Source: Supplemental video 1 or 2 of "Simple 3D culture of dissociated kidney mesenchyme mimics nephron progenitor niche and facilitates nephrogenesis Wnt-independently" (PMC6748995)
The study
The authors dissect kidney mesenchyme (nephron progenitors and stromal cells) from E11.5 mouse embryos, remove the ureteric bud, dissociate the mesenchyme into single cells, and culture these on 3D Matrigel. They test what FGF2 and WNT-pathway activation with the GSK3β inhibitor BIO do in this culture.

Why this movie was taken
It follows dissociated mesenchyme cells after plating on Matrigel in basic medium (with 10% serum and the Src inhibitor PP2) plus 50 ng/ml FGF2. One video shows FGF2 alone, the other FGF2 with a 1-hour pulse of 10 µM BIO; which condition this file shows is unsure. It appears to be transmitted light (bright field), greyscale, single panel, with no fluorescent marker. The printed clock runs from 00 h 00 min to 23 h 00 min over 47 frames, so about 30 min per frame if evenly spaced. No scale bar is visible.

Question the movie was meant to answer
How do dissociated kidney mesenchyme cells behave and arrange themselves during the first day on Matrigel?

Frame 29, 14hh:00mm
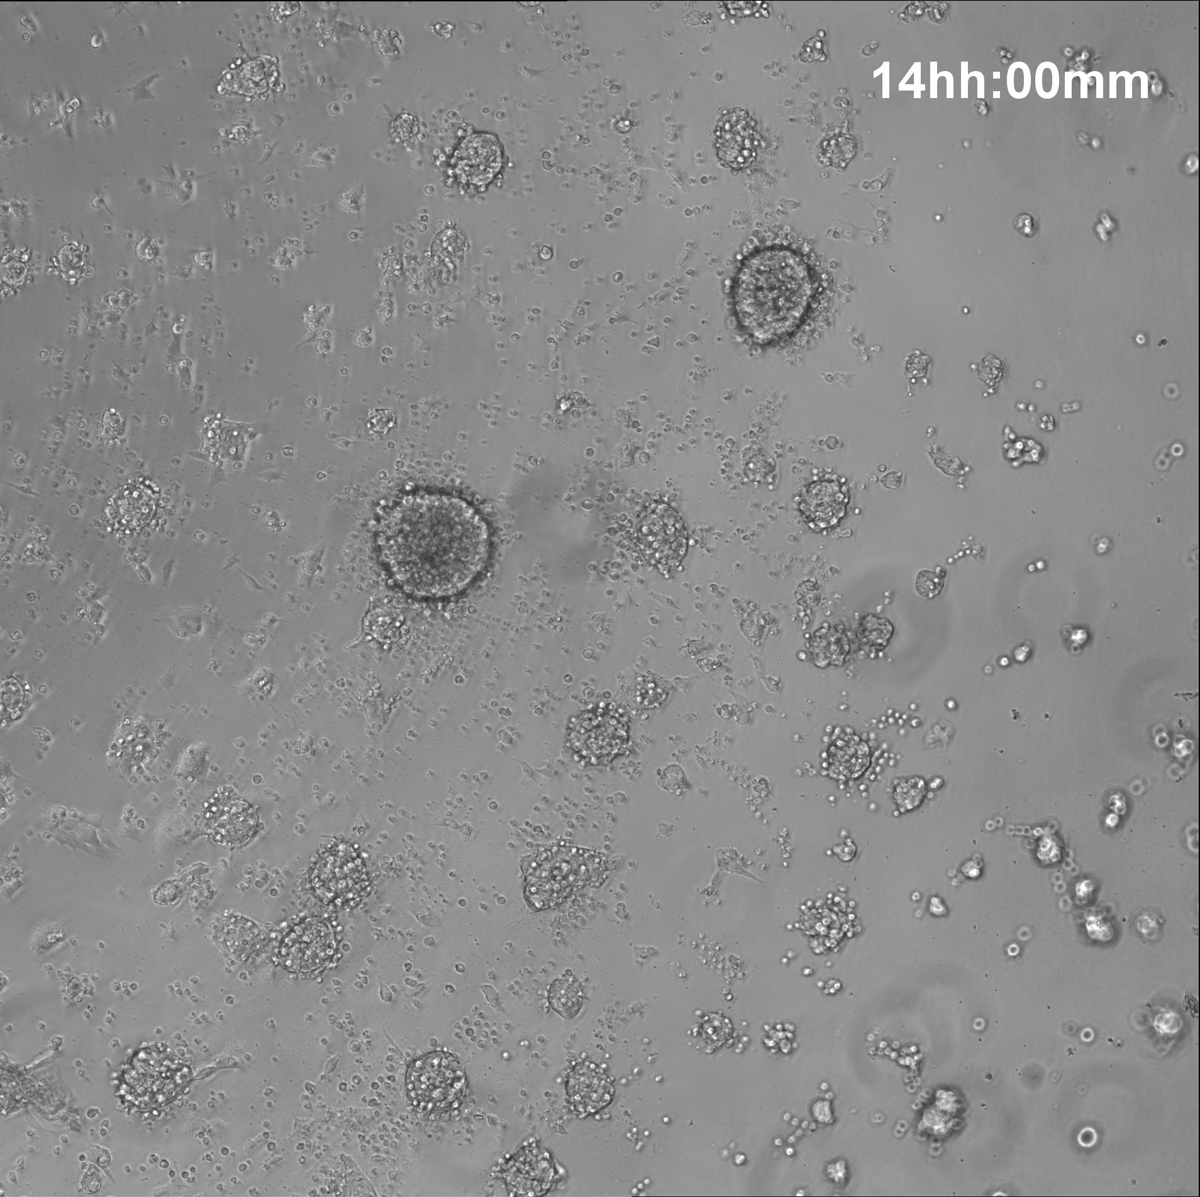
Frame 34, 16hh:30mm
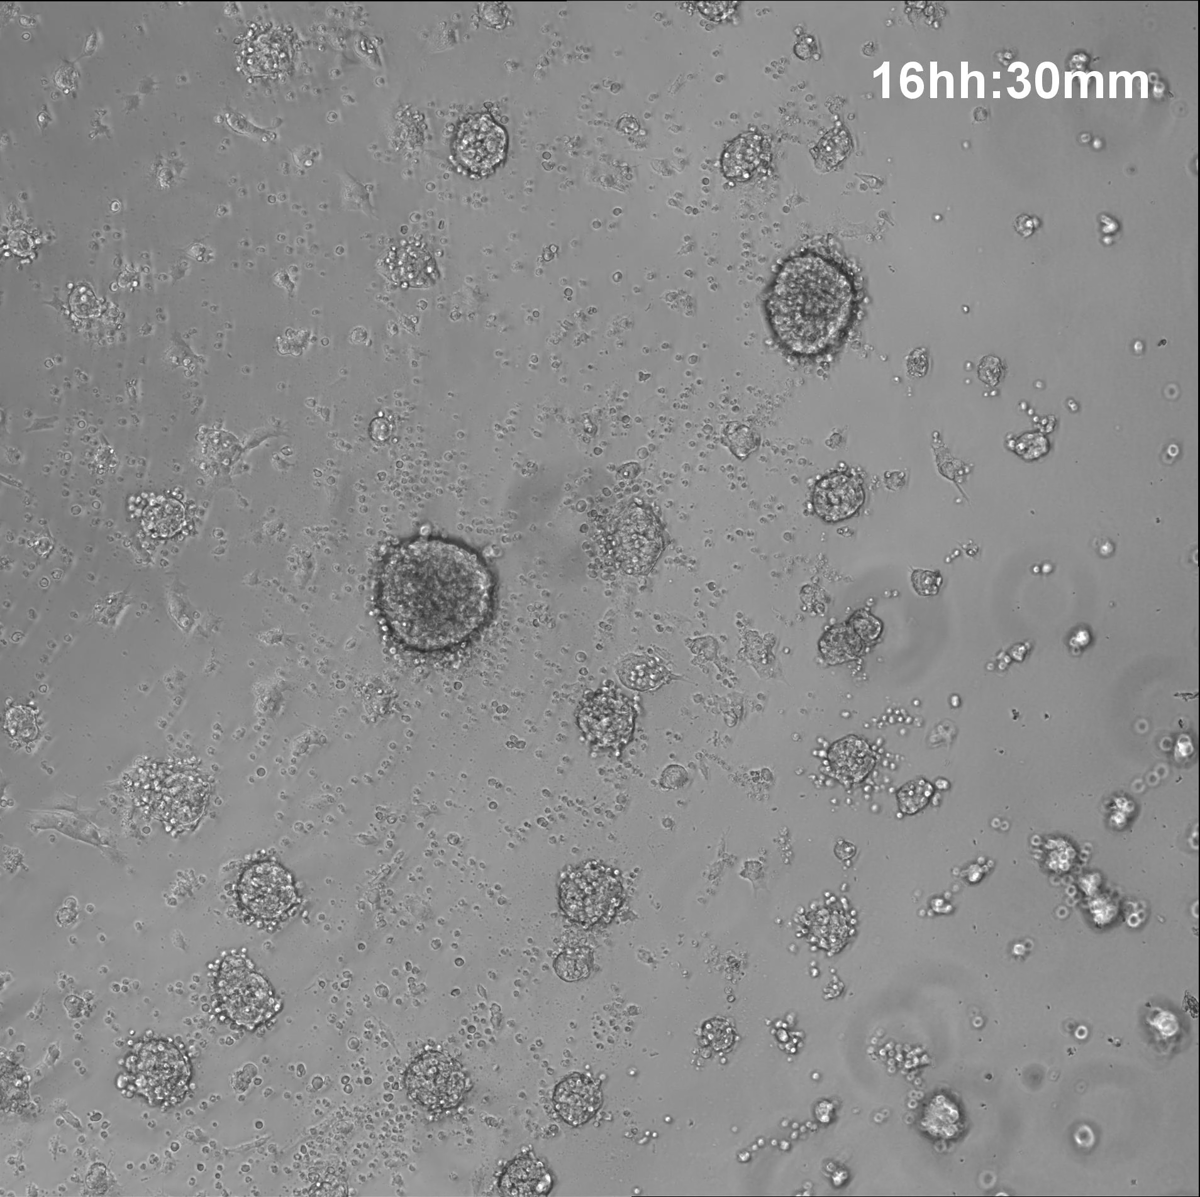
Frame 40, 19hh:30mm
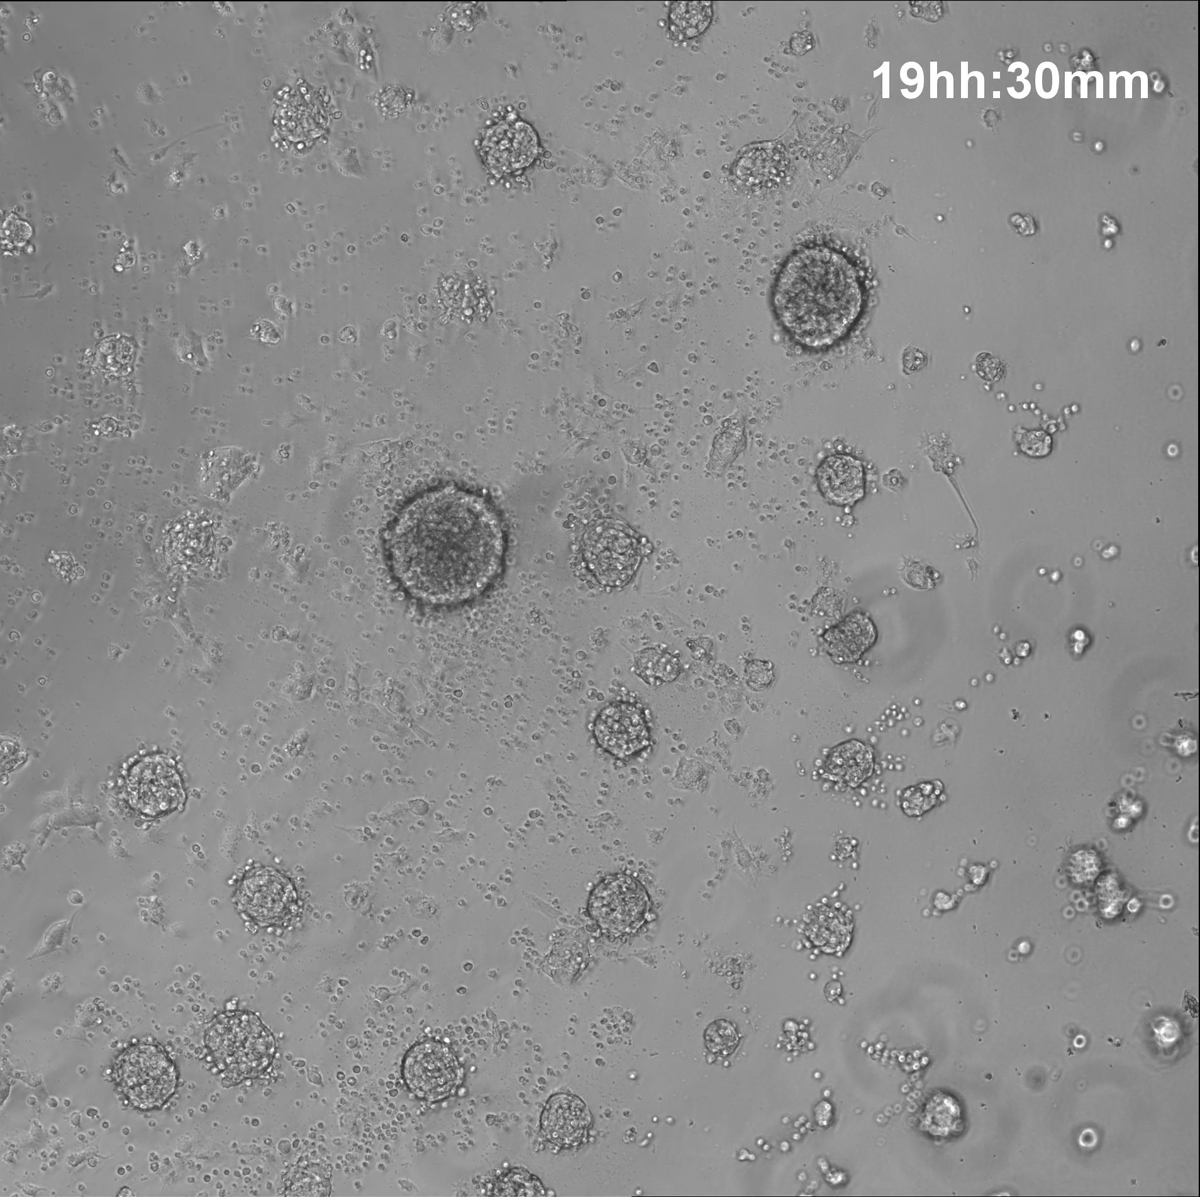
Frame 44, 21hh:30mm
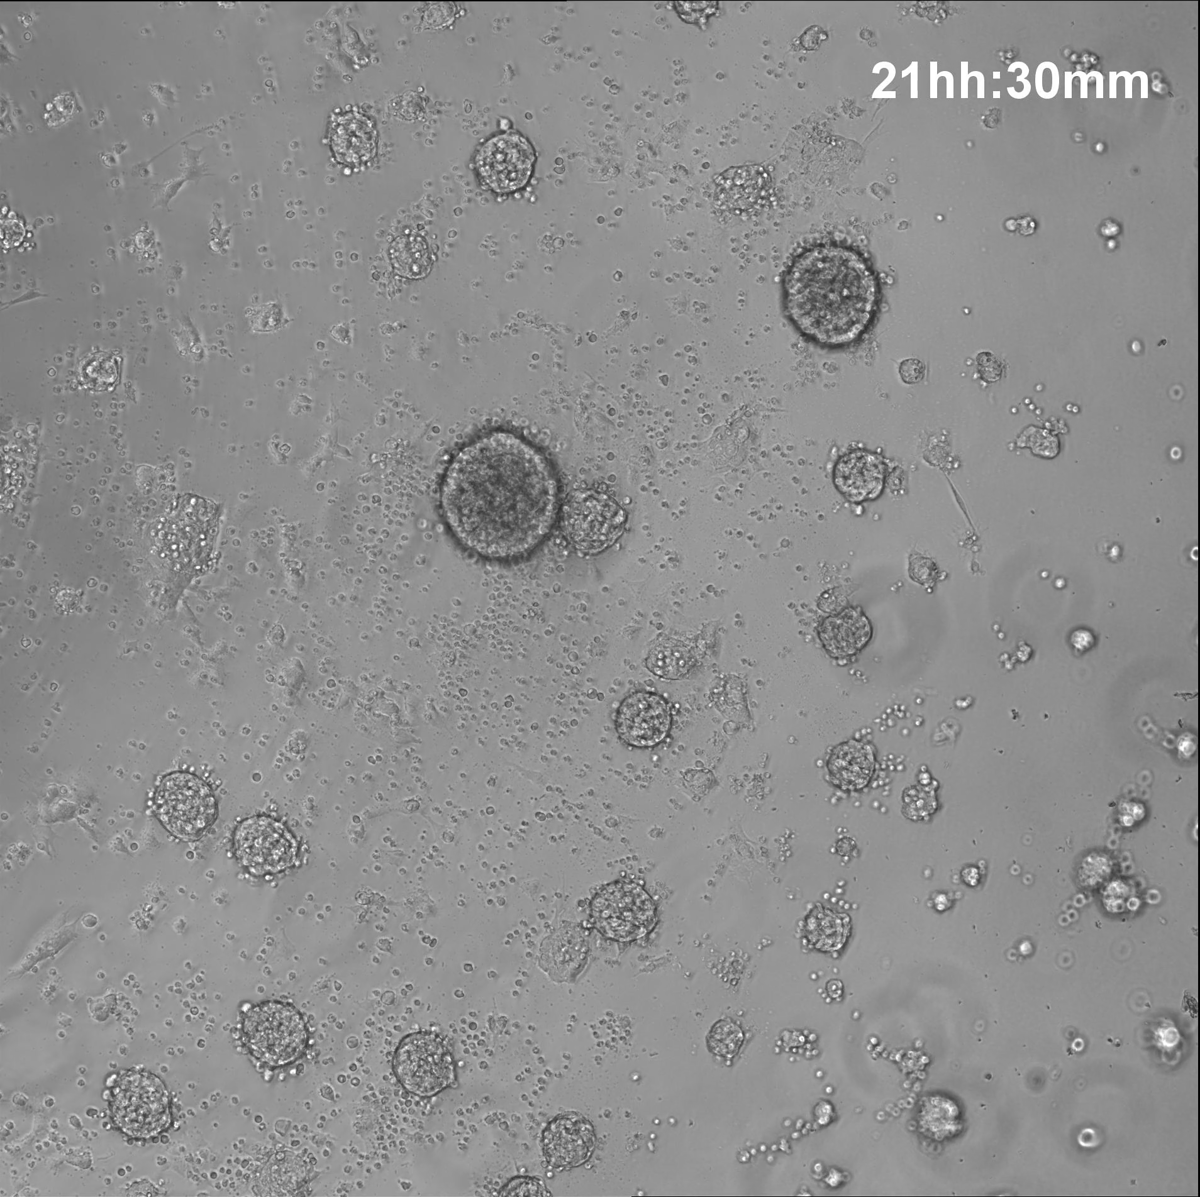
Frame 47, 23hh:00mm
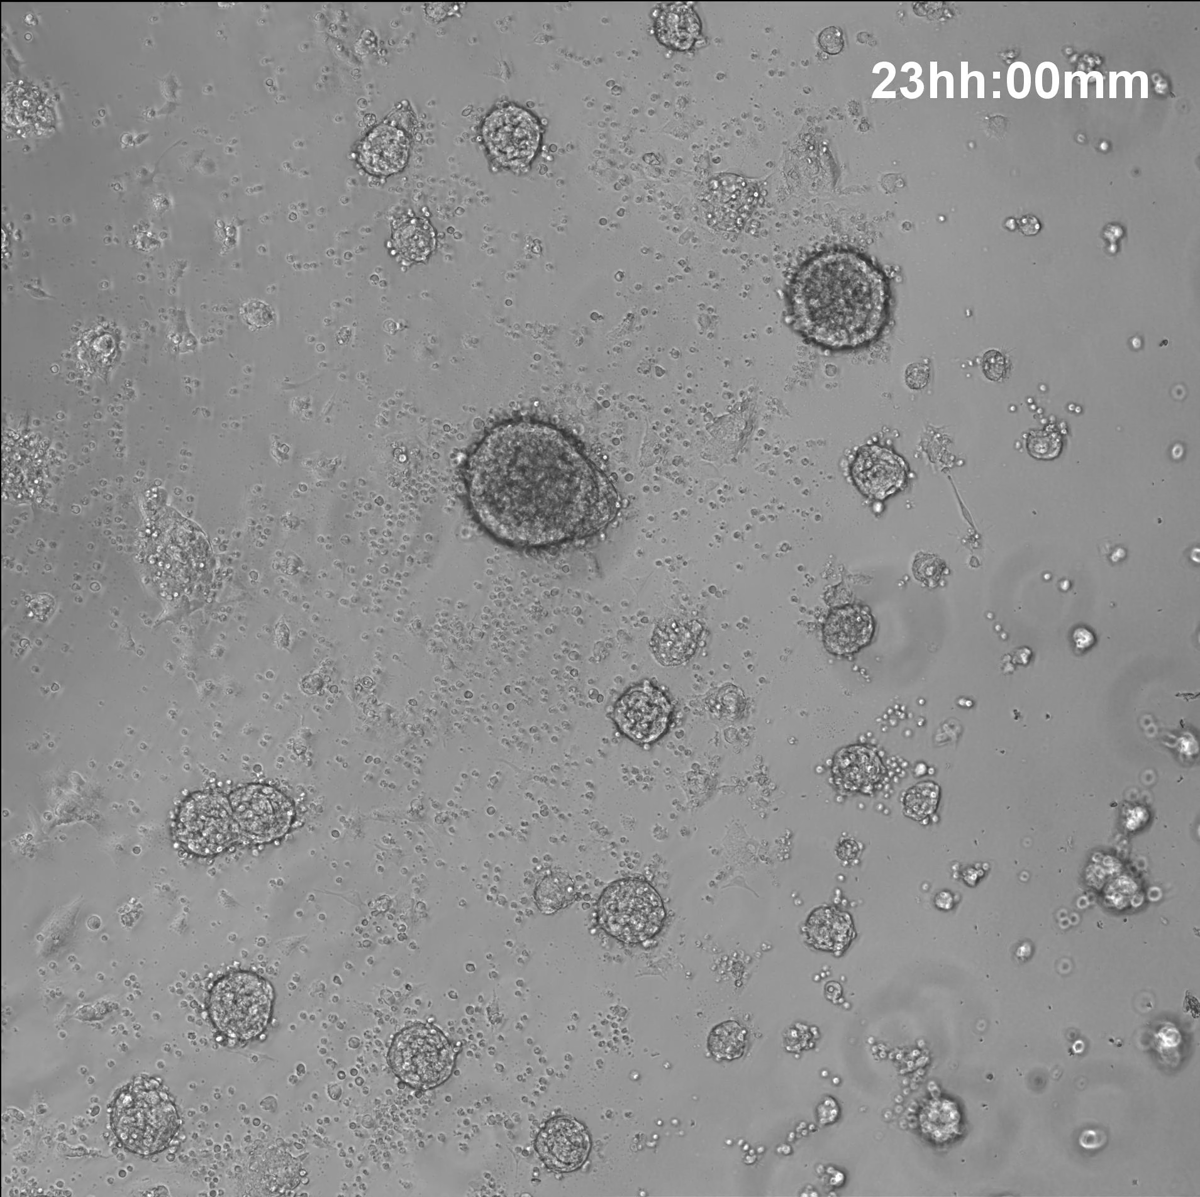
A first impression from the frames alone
The largest aggregate reverses direction and first retraces its earlier path before travelling on. Frames: the aggregate moves down the field between 14:30 and 16:30, parks until about 19:00, then jumps back up, so that at 19:30 it sits close to its 14:00 position. It then continues past that point toward a neighbouring patch until 23:00. The notes report the jumps but not the reversal. Inference: retracing fits elastic recoil, with the aggregate loading the gel or a tether that then lets go. The later overshoot toward the patch needs active pull or migration. A park, snap and advance cycle in a compact mesenchymal aggregate is not explained by surface-tension rounding.

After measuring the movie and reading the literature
Large kidney-cell ball turns back between two mergers
In one movie, the largest ball of mouse kidney mesenchyme cells slid one way while it absorbed a small clump, stayed nearly still for two hours, then moved back close to where it had been and went on to merge with another clump; what made it turn back is untested.

Dissociated kidney mesenchyme gathers on Matrigel into round aggregates. The question was whether the largest one really reverses, and whether that means elastic recoil. What cannot be settled comes first: no force or adhesion was measured, this is one aggregate in one movie, and the key test of tether release failed because the flat patch below could not be tracked (0 of 25 patches matched).

The reversal is real. The centre moves down 49 px from 14:00 to 16:30, rebounds 14 px by 17:00, stays within a few pixels until 19:00, then jumps 32 px up to within 12 px of its 14:00 position, about a tenth of its diameter. A second measure of position agrees to about 10 px. Nine of ten fixed marks moved at most 1 px during the jump, and other objects show no shared movement. The retrace is only approximate, 10.7 px off the outward line at 19:30 and 30 px at 20:00.

The outward leg has an ordinary context. A small clump at lower left touches at about 13:30-14:00 and flattens into the rim over two hours, as the aggregate shifts toward it. The last leg ends in contact with the right-hand patch at 21:30 and fusion by 23:00; that patch had been approaching. So two of two main excursions go with a merger. Whether the mergers cause the motion is inference.

The return is less well explained. It points mostly upward, not at the patch (cosine 0.23). Gel recoil is disfavoured: matched debris from 16 px beyond the rim had a median shift of zero. But only 16 of 96 of the nearest patches matched, and debris may be loosely bound, so hidden strain remains possible. A line of elongated cells between rim and stellate patch just before the jump fits a cellular hold, without showing it break.

Turning back is not special to this aggregate. With stricter, smoothed tracks, 2 of 8 to 6 of 14 aggregates here go out and back by 20 px or more, against none of 16 to 41 in the other movie; my earlier 10 of 19 was too high. Two were confirmed by eye, only one with a merger. Drug condition is inferred and unreplicated, so no BIO effect is claimed.

The paper reports sphere formation only (Figs 1-3; supplement text). Contractile coalescence of Matrigel aggregates is known in tumour cells. I judge this a new example of known coalescence with an unexplained return.

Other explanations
1) Elastic recoil of the gel (about 10%). For: near-opposite direction and decaying steps 32, 21, 9 px. Against: matched debris from 16 px beyond the rim did not move (an imposed 6 px shift was recovered exactly, though in only 6 patches); motion runs well past the 14:00 position. Not excluded: strain under the sphere, debris not bound to the gel, or the 77-92% of patches that failed to match.
2) Release of a cellular tether (about 20%). For: a line of elongated cells lies between the lower rim and a flat stellate patch at f38-39, and the rim is clear of it at f40 (a check picture). The needed test, recoil of the stellate patch, failed: 0 of 25 patches could be matched across f37-40, so it is untested either way. Strand breakage is not resolved at 30 min.
3) Rolling or drift in medium currents (about 9%). For: a bright rim cell seems to shift from about 15 to 35 deg at f39-40 (by eye, identity uncertain). Against: no shared motion of other objects.
4) Stage drift or spliced frames (<1%): fixed marks hold still.

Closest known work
Nearest: PMC5338862 (opened by keyword) and its predecessor PMC4366230 (opened by keyword): tumour-cell aggregates in Matrigel coalesce through cell cables that contract and move small aggregates into larger ones. Same: aggregates merging over a distance in Matrigel. Differs: tumour lines within the gel, normal melanocytes did not coalesce, and the passages read describe no reversal of the large aggregate. Left as new: the path with its pause and return, in embryonic kidney mesenchyme on top of Matrigel. Also PMC10483614 (opened by keyword; cancer clusters coalesce by directed migration, abstract), PMC11463967 (opened by keyword; nephron progenitors cluster under Wnt activation in 6 h time-lapse, cells rather than spheres), PMC11820107 (opened by keyword; tumour spheroid fusion), PMC7387529 (abstract only; spheroid fusion).

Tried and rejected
Whole-field phase correlation failed on a function argument. A texture mask leaked onto attached cells and lost f40-47; replaced by ring fitting, whose fits before about f22 are poor and unused. A check template tracks put several points on one sphere; used only for the shared-motion check. A check debris rings were centred on a fixed point and include results against stillness (means of -2.6,3.6 px at f37-38, -0.9,-1.4 at f39-40 of its neighbouring interval f38-39 label shift aside, -1.8 and 1.0 px at f41-43, few patches each); note its printed labels run one frame early, so its '38->39' line and '39->40' line cover the intervals starting at f39 and f40. Superseded by the rim-centred a check. The looser reversal count of a check was superseded. Recoil of the stellate patch could not be measured. Nine literature searches found no report of this reversal; that is weak evidence of absence.

